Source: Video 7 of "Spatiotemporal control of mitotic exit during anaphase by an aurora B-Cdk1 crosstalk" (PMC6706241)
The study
The authors use live imaging and drugs or gene perturbations in Drosophila, human and mouse cells to test how Cyclin B1, its kinase partner Cdk1 and the kinase Aurora B relate to the timing of mitotic exit.

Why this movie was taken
It belongs to a set in which the proteasome is blocked with MG132 (20 µM) and a kinase inhibitor is then added during anaphase. One cultured Drosophila S2 cell on concanavalin A is filmed by spinning-disc confocal. It stably expresses Cyclin B1-GFP and mCherry-α-tubulin; SiR-DNA labels the chromosomes. In the set, metaphase cells were selected and MG132 was added after the first acquisition round. Here the Aurora B inhibitor (Binucleine-2, 40 µM) was added 35 min after anaphase onset. Left panel: merge, Cyclin B1 white, tubulin green, DNA magenta. Right panel: one channel in inverted grey, probably Cyclin B1-GFP, but not stated. Stacks every 5 min; printed clock in h:min, 00:00 to 10:00; what time zero marks is not stated. No scale bar.

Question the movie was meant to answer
With the proteasome blocked, what happens to the chromosomes, spindle and Cyclin B1 signal after Aurora B is inhibited during anaphase, and when?

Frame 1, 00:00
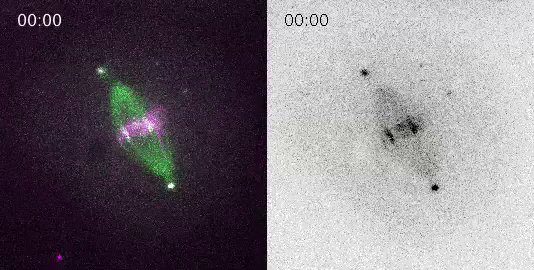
This S2 cell is in metaphase, with Cdk1 still active enough to hold a bipolar spindle and condensed chromosomes. Tubulin marks two half-spindles meeting at a SiR-DNA plate across the equator, and no sister chromatids have separated. Cyclin B1-GFP, which reports where Cdk1's activating partner sits, is concentrated at both centrosomes and in foci within the plate, probably kinetochores or centromeres, with weaker signal along the spindle and in the cytoplasm. One centrosome sits slightly away from the main microtubule mass, so its link to that pole may be loose.

Normally, once kinetochores are attached and the checkpoint is satisfied, APC/C-Cdc20 ubiquitinates securin and Cyclin B1. The proteasome destroys both, freeing separase to cut cohesin and lowering Cdk1 activity so phosphatases can reverse mitosis. Aurora B, in the chromosomal passenger complex, moves from centromeres to the spindle midzone at anaphase.

MG132 should stop further Cyclin B1 destruction; because it is added after the first acquisition round, this frame may precede it. If the cell still enters anaphase, Cyclin B1 should persist. Inhibiting Aurora B 35 min later then tests whether that kinase helps hold back mitotic exit, read by chromatin decondensation, spindle reorganisation and Cyclin B1 signal.

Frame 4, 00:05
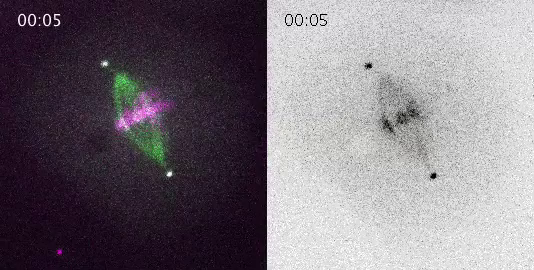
The cell is still in metaphase. SiR-DNA shows one plate with arms projecting from it and no pair of sister sets moving poleward, so cohesin probably still holds the sisters together and Cdk1 activity remains high enough to keep the chromosomes condensed. The chromosomes have shifted a little within the plate, as expected while kinetochore microtubules keep growing and shrinking.

Cyclin B1 remains at both centrosomes and in clusters along the plate. The plate clusters look somewhat paler than before, while the centrosomes hold their signal. This could be early local loss or release as kinetochores attach, but focus, bleaching or the noise could also explain it, and one interval cannot decide. These clusters match the dark foci in the single-channel panel, supporting its reading as Cyclin B1-GFP.

Both centrosomes now sit just beyond the dense microtubules, yet the spindle stays bipolar, so its poles are probably focused partly independently of them.

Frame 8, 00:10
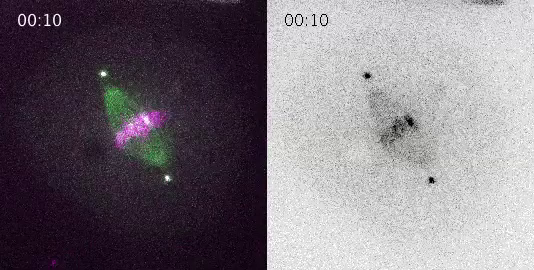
The cell is still holding metaphase, and its chromosomes are now better gathered at the equator. The arms that projected toward one half-spindle have drawn in, leaving a more compact SiR-DNA band. Balanced pulling by kinetochore fibres and outward pushing on the arms probably did this, though chromosomes turning within the stack could add to the effect. I see no separated sister sets, and the centrosomes are no farther apart, so neither poleward chromosome movement nor anaphase spindle elongation has begun.

Cyclin B1 stays strong at both centrosomes and on the plate, where one focus now stands out against fainter, more scattered signal. That weakens my earlier suggestion of early loss from the plate: the signal looks redistributed, or differently sampled in focus, rather than steadily falling. Persistent Cyclin B1 fits sustained Cdk1 activity. It would also fit MG132 blocking its destruction, but a normal metaphase cell would look the same, so this frame cannot show that the drug is working.

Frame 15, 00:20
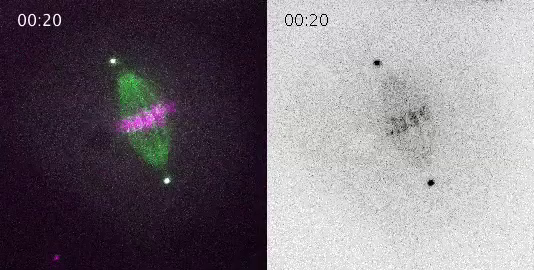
The cell remains in metaphase, but its Cyclin B1 has begun to decline. The signal summed over the whole cell is now roughly 14% below the first frame. The plate loses most, its brightest foci down by about a third, and the spindle fades too, while both centrosomes stay strong. Release from attached kinetochores could explain the plate, but not the fall in the whole cell. That fits slow destruction which MG132 has not yet stopped, although bleaching could contribute. Smaller foci now spread along the plate, some perhaps in two rows; sister kinetochores under tension could produce that, but the noise prevents pairing them.

The centrosomes move apart in two steps, by roughly 7%, which only restores the length lost in the first ten minutes, and the half-spindles line up better across a flatter SiR-DNA plate. Sliding of antiparallel microtubules and balanced kinetochore-fibre tension probably drive this, although a tilting spindle would look similar. With one unbroken plate, this is not anaphase elongation, so cohesin probably still holds. The condensed chromosomes show that enough Cdk1 activity remains.

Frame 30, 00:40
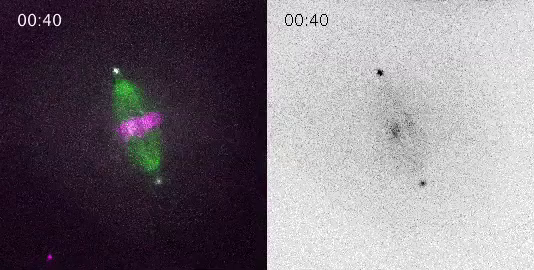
The cell is still in metaphase, but it keeps losing Cyclin B1. The signal summed over the cell is now about a third below the first frame, and the plate and spindle have fallen by roughly 40%. The plate foci fade over the first ten minutes, leaving a diffuse patch within the chromosomes. Then one centrosome dims while its partner stays strong. Release from stably attached kinetochores may contribute at the plate, but a fall throughout the cell points to slow APC/C-driven destruction that MG132 has not fully blocked, with some bleaching possible. In fly embryos, Cyclin B destruction begins near centrosomes and spreads along the spindle; here dimming at only one centrosome could also be drift out of focus.

The centrosomes come about 13% closer by 00:35 and then part slightly, so spindle length is still fluctuating with changing forces or tilt. SiR-DNA forms a shorter, thicker band, which may be chromosomes packing together or a plate turning. I see no two sister sets moving poleward. Cohesin therefore probably still holds, and the condensed chromosomes and bipolar spindle suggest that the remaining Cyclin B1 supports enough Cdk1 activity.

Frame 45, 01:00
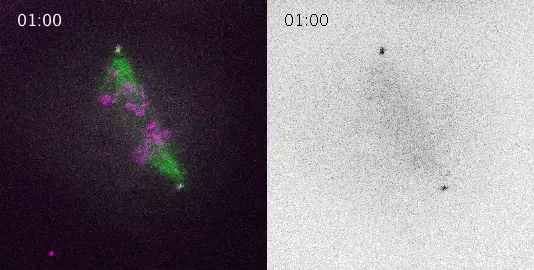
The cell has now entered anaphase, but the chromosomes separate slowly and unevenly. The plate loosens by 00:50, and by 01:00 two ragged SiR-DNA groups lie apart, with one small piece well ahead near a pole. Separase has probably cut cohesin, which implies that enough securin was destroyed before or despite MG132. Cohesion fatigue could also contribute, since prolonged metaphase, including under MG132, scatters chromatids in human cells (PMC3149067). The centrosomes move about 26% farther apart, now exceeding the earlier fluctuations, so antiparallel sliding and cortical pulling are probably elongating the spindle.

Cyclin B1 has fallen alongside: summed over the cell, about 40% is gone since the first frame, and the chromosomes have lost more than half. The centrosome that dimmed at 00:40 brightens at 00:45, then weakens again, so focus changes overlie a real decline there. Partial destruction of Cyclin B1, with securin, is therefore the likeliest route into this anaphase. What remains at both centrosomes and faintly along the spindle probably keeps the chromosomes condensed and may hinder orderly segregation. Tubulin stays polar, with no dense midzone. If onset was around 00:45–00:50, Binucleine-2 is still some 20–25 minutes away.

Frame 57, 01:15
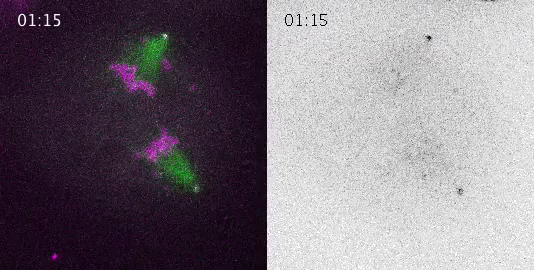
The cell has separated its chromosome sets but is not completing anaphase: each half-spindle keeps a metaphase-like form. The sets draw farther apart until about 01:10, then nearly stall, still roughly as far from their poles as before. The centrosomes part by about 10%, then lose over half that gain. Separation therefore came mainly from the half-spindles moving or turning apart, with little sustained poleward chromosome movement.

Cyclin B1 has meanwhile stopped falling. Its cell-wide signal levels off at about 60% of the starting value from 01:00 to 01:15, so MG132 has probably now blocked destruction and left a stable residue; continuous bleaching would not level off this way. That residue, still visible at both centrosomes, may keep Cdk1 active enough to hold the chromosomes condensed. Faint Cyclin B1 foci also appear over one set, perhaps kinetochores that lost tension, though the signal is near noise.

Small SiR-DNA pieces near one pole at 01:05 lie farther back and to the sides by 01:10, as renewed attachment or pushing on the arms could produce. Tubulin between the sets thins without forming a dense midzone. By my onset estimate, this still precedes Binucleine-2.

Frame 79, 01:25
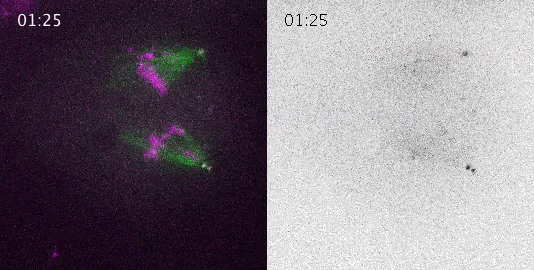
The cell reaches Aurora B inhibition at 01:20, when the printed "Aurora Bi" label appears, which places anaphase onset near 00:45 and supports my estimate. It has not exited mitosis: SiR-DNA is still compact, Cyclin B1 remains at both poles, and its cell-wide signal stays at the level reached by 01:15. Five minutes may be too short for a response.

The half-spindles pivot instead, until their axes lie more nearly side by side. The centrosomes come about 25% closer, mostly after 01:20, while the chromosome sets close by only about a tenth. Without a dense midzone, little probably links the halves. Faint microtubules also extend beyond the chromosomes, already visible at 01:20, so each half may be building a second, metaphase-like side under persistent Cdk1 activity rather than because of the drug. A companion cell given MG132 alone also bent and pivoted its half-spindles within half an hour of separating its chromosomes.

Cyclin B1 resolves into two dots at one pole by 01:20 and at the other by 01:25, perhaps disengaged centrioles or pairs turned into view. A small chromosome piece lies within one half-spindle, so attachments there remain unsettled.

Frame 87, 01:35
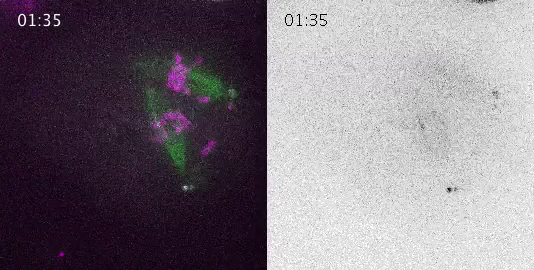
Fifteen minutes after Binucleine-2, the cell still has not exited mitosis, but its chromosome sets are less well aligned. SiR-DNA remains compact, and Cyclin B1 persists at the poles: one pole's paired dots dim at 01:30 and recover by 01:35, while the other pole looks weaker and more diffuse. The cell-wide Cyclin B1 signal is unchanged since before the drug, so substantial Cdk1 activity probably remains.

One chromosome band becomes a lumpy cluster and the other set an arc, with several pieces beside the spindles or near a pole. Losing Aurora B's correction of attachments could worsen this disorder, but it began before the drug.

The half-spindles keep pivoting, bringing the chromosome sets about a third closer while their poles stay nearly as far apart. Microtubules beyond the arc-shaped set are now clearer, supporting a second spindle side rather than a shared midzone. The centrosome of that half now sits beyond its dense microtubules, perhaps from weakened anchorage. A faint Cyclin B1 focus lies beside that chromosome set at 01:25, 01:30 and 01:35, so it is probably a kinetochore rather than noise.

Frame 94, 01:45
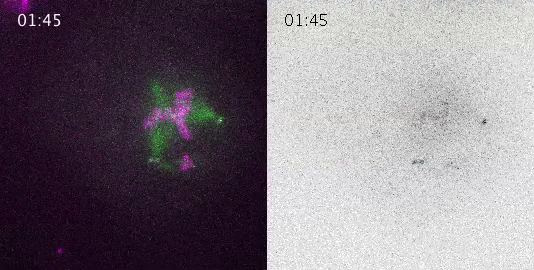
The cell is reversing its spatial separation: the two half-spindles have merged into one roughly tripolar spindle, and their chromosome sets now meet in a single branched plate. The sets come into contact by 01:40 as the poles draw about 20% closer, and the plate sharpens by 01:45. Two poles carry Cyclin B1-labelled centrosomes. The third, formed where microtubules extended beyond the chromosomes, has no visible Cyclin B1 focus, so it is probably an acentrosomal pole made by both "second sides" being focused together. Cohesion is not restored; single sisters are probably just being gathered by shared microtubules.

This is renewed metaphase-like organisation, not mitotic exit, 25 minutes after Binucleine-2. SiR-DNA stays compact, and Cyclin B1 foci reappear across the plate and on a stray piece beside one pole, probably kinetochores lacking tension or stable attachment. Microtubules from that pole reach toward the piece. Persistent Cdk1 activity best explains this. Aurora B inhibition is not needed for it: a companion cell given MG132 alone also rejoined its half-spindles into one bipolar spindle, although more slowly and through linked, multipolar arrays.

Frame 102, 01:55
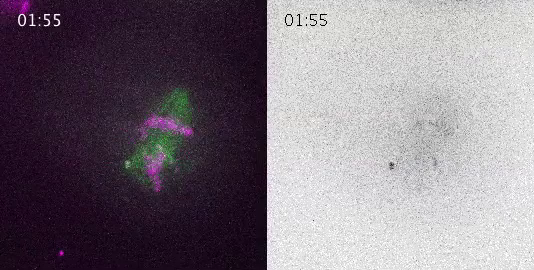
The tripolar spindle is becoming more bipolar as its two centrosomal poles are drawn together. The centrosomes come about a quarter closer by 01:50. By 01:55 one broad microtubule mass lies opposite the upper pole, which still lacks a visible Cyclin B1 focus, supporting an acentrosomal origin. Minus-end motors such as Ncd and dynein probably drive this, since fly cells commonly cluster extra poles this way, though spindle turning could exaggerate the speed.

The branched plate splits accordingly. Chromosomes facing the upper pole form a clean transverse band, while the branch between the converging poles is left behind as a second group, apparently joined by the stray piece that microtubules were contacting at 01:50.

Thirty-five minutes after Binucleine-2, chromosomes remain compact and mitotic exit is not evident. Cyclin B1 stays clear at one centrosome, with faint foci on the chromosomes. The other centrosome is dim at 01:50 and then uncertain: a weak focus beside the lower chromosomes could be it or a kinetochore, so this may be focus rather than loss.

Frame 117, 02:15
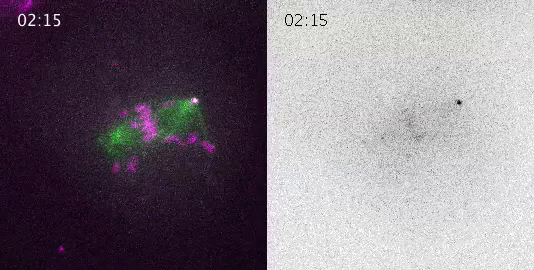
The cell has rebuilt a nearly bipolar, metaphase-like spindle. At 02:00 microtubule bundles run between two separate chromosome groups. By 02:05 most SiR-DNA has gathered centrally, and by 02:15 it forms a compact plate between two microtubule masses. Shared kinetochore fibres and outward pushing on the arms probably drive this, helped by pole clustering, although spindle turning contributes. Several small pieces remain along the flanks; lost Aurora B error correction could leave them there, but strays preceded the drug.

A Cyclin B1 focus appears at the formerly unmarked pole at 02:10 and is strong at 02:15, so my acentrosomal reading no longer holds for this pole now: the second centrosome either moved there or was previously out of focus. Meanwhile the opposite centrosome fades from view. One brightening as the other fades argues for tilt or local exchange rather than cell-wide destruction.

Fifty-five minutes after Binucleine-2, condensed chromosomes and faint Cyclin B1 on the plate suggest that Cdk1 activity still prevents mitotic exit.

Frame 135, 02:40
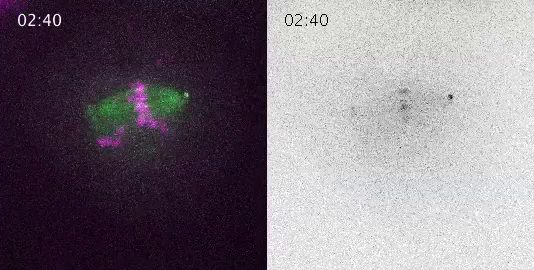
The cell is consolidating its rebuilt bipolar spindle, not exiting mitosis, 80 minutes after Binucleine-2. The plate becomes narrower and straighter, while the poles stay about equally far apart from 02:25 as the axis turns. The spindle has therefore reached a near-steady length, with no renewed anaphase separation.

The strays are being gathered. Those trailing toward one pole shorten into a tail joined to the plate by 02:40, and a piece near that pole is no longer seen from 02:35, either aligned or out of focus. On the other flank, microtubules from the opposite pole reach two pieces by 02:25, and these then lie closer to the spindle. If these are single sisters, merotelic attachment to both poles could hold them at the equator, and losing Aurora B would stabilise it.

Cyclin B1 reappears at the opposite pole by 02:20–02:25, so that centrosome was hidden or temporarily depleted, not lost. Centrosomal signal still fluctuates, but clearer plate foci by 02:40 and compact chromosomes suggest persistent Cdk1 activity. If the drug is working, Aurora B inhibition alone has not overridden it.

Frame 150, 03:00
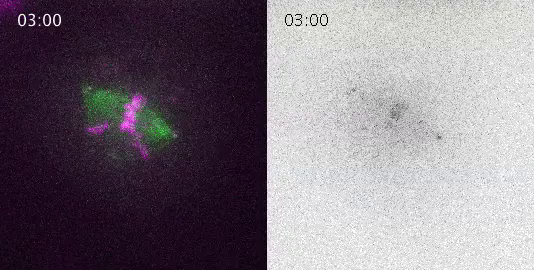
The rebuilt spindle is holding a steady metaphase-like state while turning as one unit, 100 minutes after Binucleine-2. Its axis swings by about 35°, mostly after 02:45, but the centrosomes stay equally far apart, so this is reorientation, probably by cortical pulling on astral microtubules or loose anchorage, rather than elongation.

The main plate stays compact and turns with the spindle, but my earlier view that the strays were being gathered was too optimistic. The tail detaches by 02:45, its pieces spread toward one pole by 02:50, then regroup and trail from the plate by 03:00; the other stray stays beside the opposite half-spindle. Faint microtubules reach this flank, so attachments are probably still changing, although error correction without Aurora B would be poor.

Cyclin B1 persists on the plate, clustering more clearly at 03:00. The brighter centrosome dims only in that last frame, which is too brief to call destruction given earlier recoveries. Condensed chromosomes still point to active Cdk1.

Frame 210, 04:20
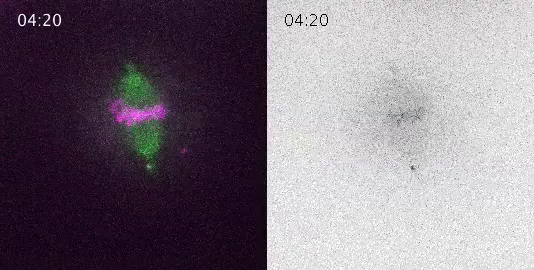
The cell has gathered nearly all of its chromosomes into one plate and still has not exited mitosis, three hours after Binucleine-2. The strays reach the plate edge between 03:10 and 03:40, so the gathering I withdrew at 03:00 was delayed rather than failed. One end stays loose: it projects at 03:50, nearly separates at 04:05 and forms a clump by 04:20. If these are single sisters, merotelic attachments and outward pushing on arms could centre them without Aurora B's error correction. A small SiR-DNA piece remains outside the spindle, apparently unattached.

The axis turns about another 50°, mostly by 03:40. The poles part by roughly 12% and then lose most of that gain, so this is fluctuation or tilt, not anaphase.

Cyclin B1 recovers at the brighter centrosome by 03:25, arguing against destruction there; the other pole becomes hard to see, as before. Foci line the plate at 04:20. Together with compact chromosomes, they suggest that Cdk1 remains active and that Aurora B inhibition, if effective, is not enough to drive exit here.

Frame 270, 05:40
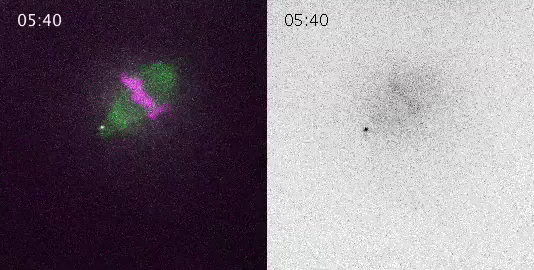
The rebuilt spindle keeps its metaphase-like state for another 80 minutes, so the cell still has not exited mitosis 4 h 20 min after Binucleine-2. The loose chromosome clump reaches along one half-spindle at 04:30, shrinks to a nub by 04:45 and joins the plate by 05:00. From 05:25 the plate's other end frays instead, first toward one pole and then the other, so attachments or arm positions there are still shifting. The outlying piece is not seen beside the spindle after 04:25, perhaps because it left the focal range.

The axis turns about 60°, mostly after 04:45, while spindle length only fluctuates. The pole facing away from the bright centrosome becomes blunt by 05:25, as if its microtubules were less tightly focused, though tilt could do this.

Cyclin B1 fades from the brighter centrosome and returns at least four times, and at 04:35–04:40 both centrosomes carry it, arguing for focus changes or reversible exchange rather than destruction. Its plate signal persists but blurs into a faint line. With compact chromosomes, this suggests that Cdk1 activity remains high enough to block exit.

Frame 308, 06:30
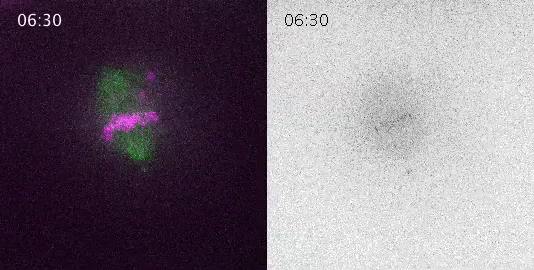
The rebuilt spindle still holds one condensed plate without exiting mitosis, 5 h 10 min after Binucleine-2, but it is losing chromosomes from the plate's edge again. The frayed end pulls free by about 05:55, and by 06:05 a detached piece sits beside one half-spindle, with microtubules arching from that pole toward it. It then moves closer to that pole's level, with a fainter piece trailing by 06:30. One-sided attachment could cause this; without Aurora B's error correction, realignment may be slow, though earlier strays did return.

The axis turns about 70°, mostly after 05:55, at nearly constant length, so this is rotation without anaphase elongation. The blunt pole becomes pointed by 06:05–06:10 and blunt again by 06:30, arguing against progressive loss of focusing.

Cyclin B1 weakens at the brighter centrosome and is barely visible after 06:10, while foci line the plate at 06:30. Given earlier recoveries, this is not clear destruction, and persistent condensation still suggests active Cdk1. A sharp dot outside the spindle at 05:55 appears only once, so it is probably noise.

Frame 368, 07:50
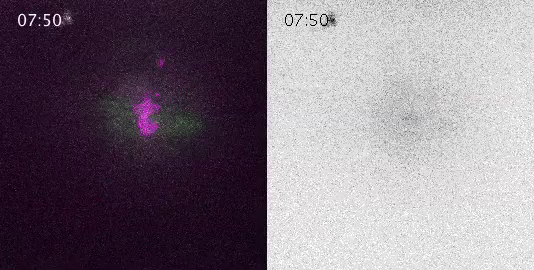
The cell still has not exited mitosis 6 h 30 min after Binucleine-2, but its metaphase-like order is weakening. The spindle turns by roughly 60°, almost all by 06:55, then keeps its axis and a fluctuating but similar length. Its plate stays straight until 07:20, becomes ragged by 07:35, and is a shorter, notched clump by 07:50. Chromosomes shifting out of alignment as kinetochore fibres weaken could cause this, though a tilting plate would look similar.

Tubulin signal in the spindle drops by about a third by 07:00 and by roughly 60% by 07:50, while SiR-DNA stays nearly as bright. That probably means fewer spindle microtubules, but mCherry bleaching or focus could contribute. The detached chromosome material remains off the spindle, so this stray has not been recaptured as earlier ones were.

Cyclin B1 reappears at one pole at 06:40–06:45, supporting the caution about destruction there. Its plate foci then blur and are hard to see by 07:35. The diffuse signal in the cell falls only slightly, so release from the chromosomes is likelier than widespread destruction. Compact chromosomes without a re-formed nucleus still suggest substantial Cdk1 activity.

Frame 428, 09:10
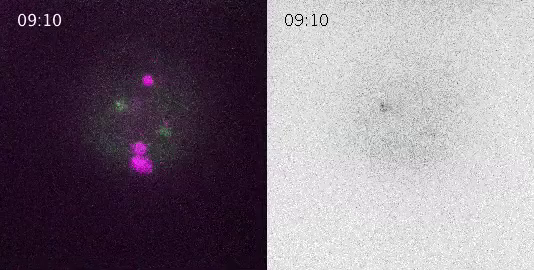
The cell has lost its spindle, ending the long metaphase-like state, but it is not clearly rebuilding nuclei. By 08:00 only thin microtubule bundles remain and most SiR-DNA is drawn toward one end of the former plate. By 08:15 that chromatin is a smooth, compact oval with no half-spindles beside it, so the tubulin fading at 07:50 probably was real disassembly as well as any bleaching. From 08:20 separate rounded chromatin bodies shift around the cell, presumably freed from kinetochore fibres; by 09:10 one sits against the main mass.

Tubulin is now diffuse, with one or two small centrosome-like foci. From 08:20 one of them carries Cyclin B1 in most frames, and the diffuse Cyclin B1 falls only slightly through the collapse, so no wave of destruction accompanies it, although chromatin-associated foci are gone.

Spindle loss could mean very late, abnormal mitotic exit. However, the chromatin becomes brighter and denser instead of expanding, and no midzone or cleavage follows, suggesting a dying cell, plausible after hours of proteasome block. A companion cell given MG132 alone kept a bipolar spindle for about nine hours, so a late effect of the added inhibitor remains possible, but single cells cannot decide it.

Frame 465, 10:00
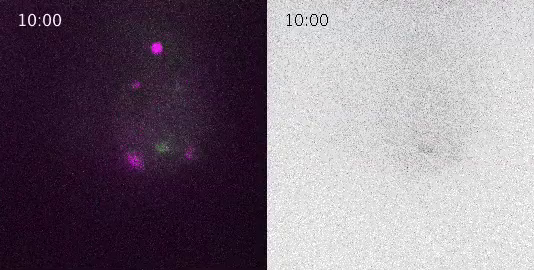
The cell stays collapsed to the end, 8 h 40 min after Binucleine-2, with neither a rebuilt spindle nor recognisable daughter nuclei. Its chromatin remains in separate bodies: the two large ones at one end give way to a single dimmer, ragged mass by 09:25, with small fragments elsewhere, and a bright globule reappears at the opposite end by 09:55–10:00. Some bodies are probably passing through focus, so this is not clear DNA loss. The scattered, dense globules still favour a dying cell over orderly mitotic exit.

Two tubulin foci, probably the centrosomes, are visible at first; one of them wanders through the cytoplasm without organising visible bundles, while the other is later faint or out of view. Cyclin B1 marks the wandering one until 09:50 and only faintly at 10:00, so some Cyclin B1 outlasts the spindle, though that alone does not prove Cdk1 is active.

Overall, this cell lost part of its Cyclin B1, separated its chromosomes, then regathered them into a condensed plate that held until about six hours after Aurora B inhibition. That suggests the residual, stabilised Cyclin B1 can block exit even without Aurora B activity, if both drugs worked.

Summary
Cyclin B1-Cdk1 keeps chromosomes condensed and the spindle in its mitotic form. Normally, proteasomal destruction of securin and Cyclin B1 couples sister separation to mitotic exit. Here the two came apart. The cell held metaphase until about 00:45 while cell-wide Cyclin B1 fell slowly, by about a third by 00:40, most steeply on the plate and spindle. The sisters separated raggedly by 01:00, so enough securin and Cyclin B1 were probably destroyed before or despite MG132. Cyclin B1 then levelled off at about 60% of its starting signal. Each half-spindle kept its microtubules, no dense midzone formed, and separation stalled around 01:10. After the Aurora B inhibitor at 01:20, the half-spindles pivoted together. They merged into a tripolar array by 01:45 and a nearly bipolar spindle by 02:15. Probably single sisters gathered into a compact plate, most complete near 04:20, although strays repeatedly left and some returned. Persistent Cdk1 activity from the residual Cyclin B1 best explains this. Tubulin faded by 07:50 and the spindle collapsed by 08:15, leaving dense chromatin globules that suggest death rather than orderly exit.

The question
After Aurora B inhibition at 01:20, the chromosomes did not decondense: the separated sets met by 01:40, formed a branched plate by 01:45 and a compact one by 02:15, which lasted until about 07:35. The spindle merged and became bipolar again (01:45–02:15; 04:20), then disappeared by 08:15. Cyclin B1 had already lost about 40% of its cell-wide signal before the inhibitor, but was steady from 01:00 to about 03:00, returned to the chromosomes by 01:45 and strengthened there by 03:00; centrosomal signal fluctuated, with a faint focus at 10:00. Aurora B inhibition therefore produced no prompt exit and no prompt Cyclin B1 loss. Companion cells help read this. With MG132 alone, Cyclin B1 fell and levelled off similarly, and the half-spindles also rejoined into one bipolar spindle by about 04:15, so the merger does not need Aurora B inhibition. With a Cdk1 inhibitor instead, the cell formed a midzone within about ten minutes and rounded chromatin masses within about 25, so exit would have been recognisable. However, neither drug's action is verified here, and these are single cells.

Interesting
1. Two anaphase half-spindles fused into one working spindle (01:25–02:15). Each may have grown a second side under persistent Cdk1, with motors then clustering the poles. I am confident of the merger, less so of the mechanism. The MG132-only cell did the same but took hours longer; whether Aurora B inhibition speeds it needs many cells. Deplete Ncd or inhibit dynein, with and without Binucleine-2.

2. Cyclin B1 foci left the plate before anaphase and reappeared at 01:45, and chromosomal signal rose by 03:00 while the cell-wide signal stayed level. This could mean reversible recruitment to kinetochores lacking stable attachment or tension. In human cells, Cyclin B1 binds unattached kinetochores and leaves on attachment (PMC6446853), and in mouse oocytes and embryos high Cdk1 activity lets lost tension reactivate the checkpoint (PMC3969274). Confidence is moderate, because signal is near noise. Co-image a kinetochore marker and Mad1, and measure Cyclin B1 turnover by photobleaching.

3. Chromosomes apparently without sisters formed a durable plate despite Aurora B inhibition. Merotelic attachment and pushing on arms could centre them. The plate is clear; singleness and attachment are inferred. Label centromeres to count kinetochores, examine their fibres by electron microscopy, and deplete chromokinesins.

